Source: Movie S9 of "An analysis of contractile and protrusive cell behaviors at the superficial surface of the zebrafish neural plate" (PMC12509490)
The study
The authors film live zebrafish embryos at high spatial and temporal resolution to describe what individual cells do at the outer (superficial) surface of the neural plate, in the future hindbrain region, while the plate narrows toward the midline and begins to internalize. They also examine embryos mutant for cdh2, which encodes the cell–cell adhesion protein Cdh2.

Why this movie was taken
It compares the two genotypes side by side, wild type (left, labelled wt) and cdh2 fr7/fr7 mutant (right). Both embryos express membrane-GFP, shown in grey, which marks cell membranes and so outlines the cells. These are live confocal images in dorsal view, looking down on the plate, at about 11.5 hours post-fertilization. Frames are 6 s apart; 50 frames cover about 5 min. Scale bar 10 µm. No clock is printed, and the direction of the midline is not stated for this movie.

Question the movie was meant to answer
How do the cells, their outlines and their arrangement with neighbours look and behave over time in each genotype, and do the two differ?

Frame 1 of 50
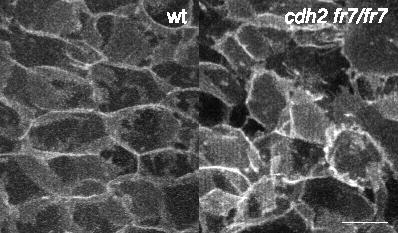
The superficial neural plate of the future hindbrain is a layer of cells that must narrow toward the midline and sink inward while still holding together. Cdh2 (N-cadherin) links neighbouring cells and, through catenins, couples their contacts to actomyosin. In other work, zebrafish cdh2 mutants start with a fairly normal-looking plate, but convergence and internalization are impaired by 11-12 h (PMC6372647). The movie asks what that loss does to single cells, using membrane-GFP to outline them.

In the wild type, the cells already behave as a cohesive tissue: they are mostly elongated along a shared axis, meet along smooth, continuous borders and join at well-defined corners. Pale crescents and bands inside several outlines show membrane lying flat there, either a sloping surface or a thin overlap from a neighbour, so some overlap may be normal. The shared axis may reflect mediolateral polarization, though the midline direction is not given.

The cdh2 mutant cells lack this order. Their sizes and shapes vary, and their borders share an orientation only about half as strongly as in the wild type. One rounded cell has a thick, ragged membrane rim, and short spikes and bright folds edge others, suggesting ruffles or filopodia-like protrusions. Small dark angular areas, blacker than anything in the wild-type field, are probably gaps in the sheet, while larger, less dark areas could be dimly labelled cells. Whether these edges are actively protruding needs the later frames.

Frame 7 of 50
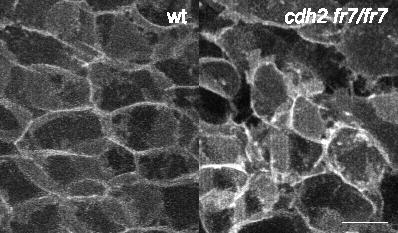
The cdh2 mutant cells are actively protruding within these 36 s, which answers the question left open at the start. The oval cell near the centre pushes a thin, faintly labelled sheet from one shoulder; it widens and ends in pointed tips. Beside it, a broader ruffled sheet spreads into the dark area, though which cell owns it is unclear. Such flat, fast-growing sheets are probably actin-driven lamellipodia. Wild-type neural plate cells labelled for actin in the same study also carry spiky, advancing edges, so protruding is probably normal here, and weak adhesion may mainly give the edges free space to show it.

Attachment between mutant cells also changes: the oval cell's neighbour rounds its facing end, and the dark pockets between them join into a longer cleft, supporting real separation. The ragged cell, meanwhile, loses most of its spikes and becomes smoother. A shared border in the upper cells disappears, but a shift in focal plane could explain that.

Wild-type cells keep the same neighbours and closed corners while their borders bend only slightly, so their junctions appear to hold the sheet together as the cells adjust shape.

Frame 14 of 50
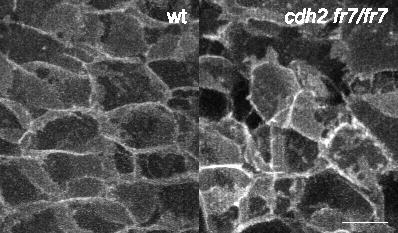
The mutant cells keep reworking their free edges rather than settling into stable contacts. Within these 42 s the oval cell's broad sheet breaks up into a narrow finger and a smaller remnant on its shoulder, while the cell body widens and becomes angular. The pale cell next to it rounds up behind a thick bright arc for about 18 s, as if pulling in, and then loses the arc again as a dark notch opens on its far side. The ruffled sheet beside them first gathers bright folds, then loses them and flattens into a fan, so its membrane is probably spreading out as actin reorganizes.

Near the end, a large cell across the dark area extends a serrated lobe into it, so protrusion is not confined to one cell. Its owner is not certain: the enveloping-layer cells that cover the plate also send thin sheets into this interface. The cleft beside the oval cell widens by about a third, and a thin strand now spans its lower end, either a new tether or a remnant of an old contact. The ragged cell's smoothing was only temporary: its rim becomes spiky again.

Wild-type cells keep their neighbours and sealed borders. One small cell's dark interior roughly halves, from about 20 to 10 µm², possibly through surface contraction or because a neighbour's pale membrane advances over it.

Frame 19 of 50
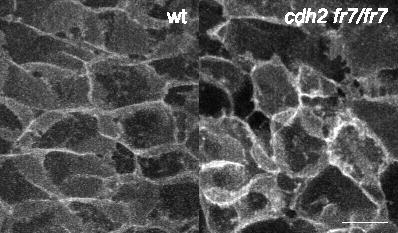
The cdh2 mutant cells are now rounding up and pulling in as well as protruding, so their outlines change within 30 s. The oval cell's fingers shorten, and the fan beside it becomes a compact lobe with a bright, well-defined rim, bordered below by a dark slit. Probably cortical tension is drawing this membrane in, although folding or a focal shift could also sharpen the rim. Just below, the dark-centred cell loses its straight base and bulges, while the pale sheet covering its upper side shrinks back, leaving more of it visible. A neighbour's lower edge also bows into a smooth arc, as expected if weak adhesion lets cortical tension dominate.

Other gaps are being covered at the same time. Pale, lacy membrane spreads from the large cell's serrated edge and fills pockets beside it, cutting the open space there by about a third to a half. Most of the dark area beyond is a dimly labelled cell, a little brighter than the true gaps. The thin strand across the cleft persists.

Wild-type cells remain sealed to their neighbours. The small cell that had narrowed widens again, from about 10 to 17 µm², so its change was reversible, as expected of a pulsing cell surface.

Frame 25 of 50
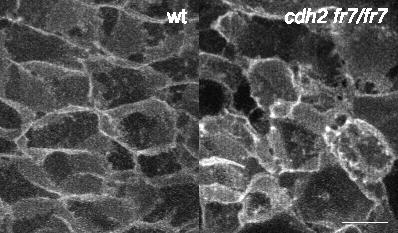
The cdh2 mutant cells keep making and withdrawing contacts: over these 36 s the cleft partly closes, losing about a quarter of its dark area. Pale membrane from the cells on both sides spreads over its narrow lower end, probably as overlapping lamellipodia, while its upper part stays dark and the thin strand persists. Separation here is therefore reversible.

The dark-centred cell's bulging base straightens into a taut, bright border, so its rounding did not last. A pale sheet re-extends over its upper side. Meanwhile the compact lobe beside the oval cell holds its bright rim for about 24 s, then rapidly gives way to diffuse, lacy membrane, probably a collapse or renewed spreading, though a focal shift could contribute. The oval cell rounds its top, and the fold at its base shrinks to a small, bright-rimmed lobe. The ragged cell's rim becomes beaded, with small loops that may be ruffles or blebs.

Wild-type cells stay joined, without comparable opening and resealing. The small cell's dark interior peaks near 22 µm² and narrows to about 15, a second cycle after its earlier narrowing. In the zebrafish forebrain plate, cell surfaces constrict and re-expand about every 45 s (PMC7846805), so this is probably a similar contractile pulse, although a neighbour's pale membrane sliding over the cell would look alike.

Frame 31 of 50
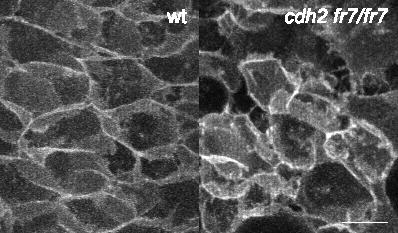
The cdh2 mutant cells keep switching between protruding, rounding and pulling apart. The ragged cell gathers its beaded membrane into a bright cluster at one corner; then, within about 12 s, a round, sharply rimmed lobe appears there while much of the remaining rim smooths. That speed suits a bleb, where pressure pushes out weakly supported membrane, but its textured interior could equally mean a folded ruffle.

The oval cell becomes angular and grows a fringe of fine spikes along its top, probably filopodia, while the lobe at its base lengthens and loses its compact, ring-like rim. The cleft beside it briefly widens again, then narrows as the oval cell and its left-hand neighbour bring their borders together. The dark-centred cell's taut base gives way to a rounded bulge again, so tension along that border appears temporary. Along the large cell's serrated edge, thin strands span dark gaps, resembling retraction fibres left as membranes part. The cleft strand still holds.

Wild-type cells remain sealed but are not static. The small cell widens to about 24 µm² while the dark interior of the cell across its shared border falls from about 29 to 21 µm², as pale membrane spreads in from that cell's edges. The two may be trading surface across an intact junction.

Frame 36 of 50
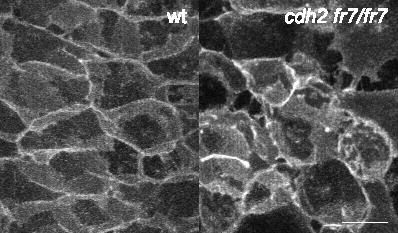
The cdh2 mutant cells lose one attachment and make another. The ragged cell's rimmed lobe loses its smooth edge within about 12 s, then the whole corner withdraws. It leaves a bright membrane speck beside the dark-centred cell, probably a torn-off adhesion remnant, and by the end the cell is nearly round with a lacy surface. The angular outline needed that anchorage, so cortical tension probably took over once it failed. The lobe's conversion into lacy membrane fits a collapsing bleb or a folded ruffle equally well.

The oval cell, in contrast, joins its left-hand neighbour: its bright corner meets that cell within about 18 s, the two borders run together as a seam, and the upper part of the cleft between them is gone. So cells without Cdh2 can still form a contact. The oval cell also loses its spike fringe and rounds its base. Gaps along the large cell's serrated margin become rounder and nearly double in area, reopening space that pale membrane had covered.

Wild-type cells keep their arrangement. Small dark pockets appear along one long border, but they are no darker than the cell interiors, so they may be bare patches between overlapping membranes rather than separation. The cell beside the small one loses more of its dark interior, down to about 16 µm².

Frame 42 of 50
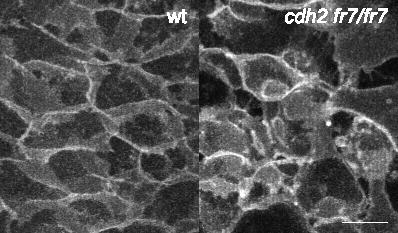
The cdh2 mutant cells are blebbing and straining at their remaining contacts. As the ragged cell draws away from its bright membrane speck, a dark gap opens between them. Within about 6 s a small, smooth, round lobe about 3 µm across bulges from the cell's retreating side; it holds its shape for about 12 s, and by the end it has shrunk into a crumpled bright knot. This fast swelling and slower retraction fits a bleb, where pressure pushes membrane off the cortex until actin reassembles beneath it, and makes blebbing more likely for this cell's earlier lobe.

The oval cell draws its rounded side into a point along taut borders, suggesting tension at a surviving contact, while the lobe at its base regains a ring-like rim. Its new seam with the left-hand neighbour holds. A smooth-edged pale sheet covers more of the dark-centred cell, whose base straightens again. Along the large cell's serrated margin, small gaps merge as strands disappear.

Wild-type cells stay joined. The cell beside the small one, whose dark interior had shrunk, opens out again to nearly 30 µm², split by a thin pale fold, so its loss of surface was also temporary. A rounded pocket persists on the long border, still no darker than the cells around it.

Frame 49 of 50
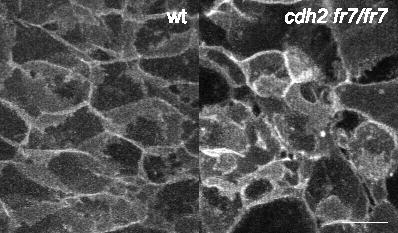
The cdh2 mutant cells are losing some connections while spreading membrane over others. At the previous frame, thin strands ran from the oval cell's point toward its right-hand neighbour. Within about 24 s they fade, the point's upper border blurs into a broad pale band, and then a short, straight border appears about 3 µm behind the old tip. The lower border stays bright and continuous throughout, and the lacy membrane beside it condenses into a bright wedge on the former tip. The cell may have pulled back when its tethers failed, but the neighbour's membrane spreading over the tip would look the same, and the oval cell stays joined to the wedge. Below it, a dim patch gains a sharp rim crossed by thin strands; it is much less dark than the open gaps, so it is probably a thinning in the membrane cover.

The gap beside the ragged cell narrows for a time as the pale sheet passes the bright speck, then returns to its earlier size. The crumpled knot is followed by another small, round lobe, consistent with repeated blebbing. The cleft nearly closes as membrane fills it, while a slit opens beside the large dark cell below.

Wild-type cells straighten borders and shift corners, yet keep their neighbours. Mutant cells have so far both lost and made contacts; the seam beside the oval cell has held for about 90 s.

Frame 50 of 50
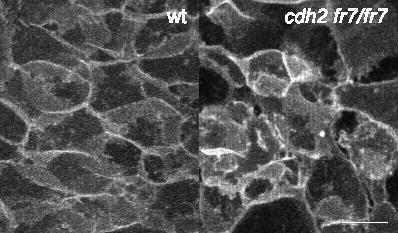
The cdh2 mutant's ragged cell is pulling its latest small lobe back in. Within these 6 s the rounded lobe becomes a compact, crumpled knot, and the dark space between it and the pale sheet grows, leaving the sheet's curved edge exposed. This matches the earlier cycle of swelling and crumpling and fits a retracting bleb, probably with actomyosin reassembling beneath the membrane. The cell has not regained a contact on this side.

The dim, rimmed patch beside the oval cell stays open but changes inside: its strands rearrange, and a thin continuous border now follows its upper edge. They could be retraction fibres or new membrane bridges, and one frame cannot decide. The oval cell itself holds its shape: the new straight border facing the bright wedge and the seam with its left-hand neighbour both persist.

Wild-type cells keep their neighbours. Several outlines sharpen or round together, including one small cell's, which suggests a slight focal shift more than coordinated contraction.

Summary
The superficial neural plate needs cells that change shape while remaining joined. Cadherin contacts provide this by linking neighbours and coupling their borders to actomyosin. Wild-type cells do so throughout the 294 s: borders bend and corners shift, but the followed cells keep their neighbours. They are not static. One small cell's dark interior repeatedly narrows and widens, about every 75 s, and the cell beside it loses and regains almost half of its dark interior between about 160 and 250 s, all within closed borders.

The cdh2 mutant sheet is irregular from the start and constantly remodels. By 36 s the oval cell extends a thin sheet, and a cleft opens beside it. By 78 s that sheet has broken into a finger and a remnant, and by 108 s several edges have rounded or withdrawn. The cleft partly closes by 144 s, reopens briefly, then seals from about 190 s as the oval cell and its left-hand neighbour form a seam that lasts to the end. The ragged cell forms a rimmed lobe by 180 s, loses its corner by about 200 s and makes small bleb-like lobes from about 228 s. Weak adhesion probably lets protrusion and cortical tension act on poorly anchored edges.

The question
The genotypes clearly differ. Wild-type cells share a long axis and keep smooth borders and stable neighbours (frames 1, 14, 31, 50). Mutant borders are about half as aligned and remodel more: after drift correction, images two minutes apart correlate at 0.53, against 0.70 in the wild type. Mutant cells spread sheets and spikes, round up, and both lose and make contacts (protrusion in frames 7–14, rounding in 19, cleft changes in 14–36, detachment in 33–37, new seam in 33–50). Protrusion itself is not the difference, because wild-type plate cells in the same study's actin movie also protrude. The difference is in order, open gaps and contact stability.

The movie answers the descriptive question for these fields, but the cause only partly. It shows one field per genotype for five minutes, without actin, myosin or adhesion markers. The mutant field drifts about 3 µm, focal shifts and dim cells complicate some gaps, and some thin sheets could belong to the overlying enveloping layer. The unstated midline prevents judging whether mutant behaviour is misdirected or impairs convergence.

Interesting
The ragged cell makes round lobes about 3 µm wide that swell within about 6 s and crumple within about 20 s, after it loses a corner attachment (frames 38–50). Blebbing is likely (moderate confidence). Zebrafish lateral-line cells likewise bleb instead of extending lamellipodia when their overlying skin is removed (PMC7688310), so loss of contact with a covering layer is an alternative to loss of Cdh2 contacts. Imaging membrane with F-actin and myosin, and tracking the enveloping layer above, would separate these.

The wild-type small cell's dark interior peaks near frames 9, 22, 34 and 45 and dips near 15, 26 and 39. Forebrain plate cells constrict with a median cycle of about 45 s (PMC7846805), so a contractile pulse is plausible, but a neighbour's membrane sliding over the cell or a focal shift keeps confidence low to moderate. A myosin reporter with z-stacks would decide.

Mutant cells still form strands and a seam that holds for about 100 s. Residual adhesion, perhaps through another cadherin, could do this (moderate confidence; the molecule is a guess). Laser cutting would test whether the seam carries tension, while staining for other cadherins and removing candidates would test the source.

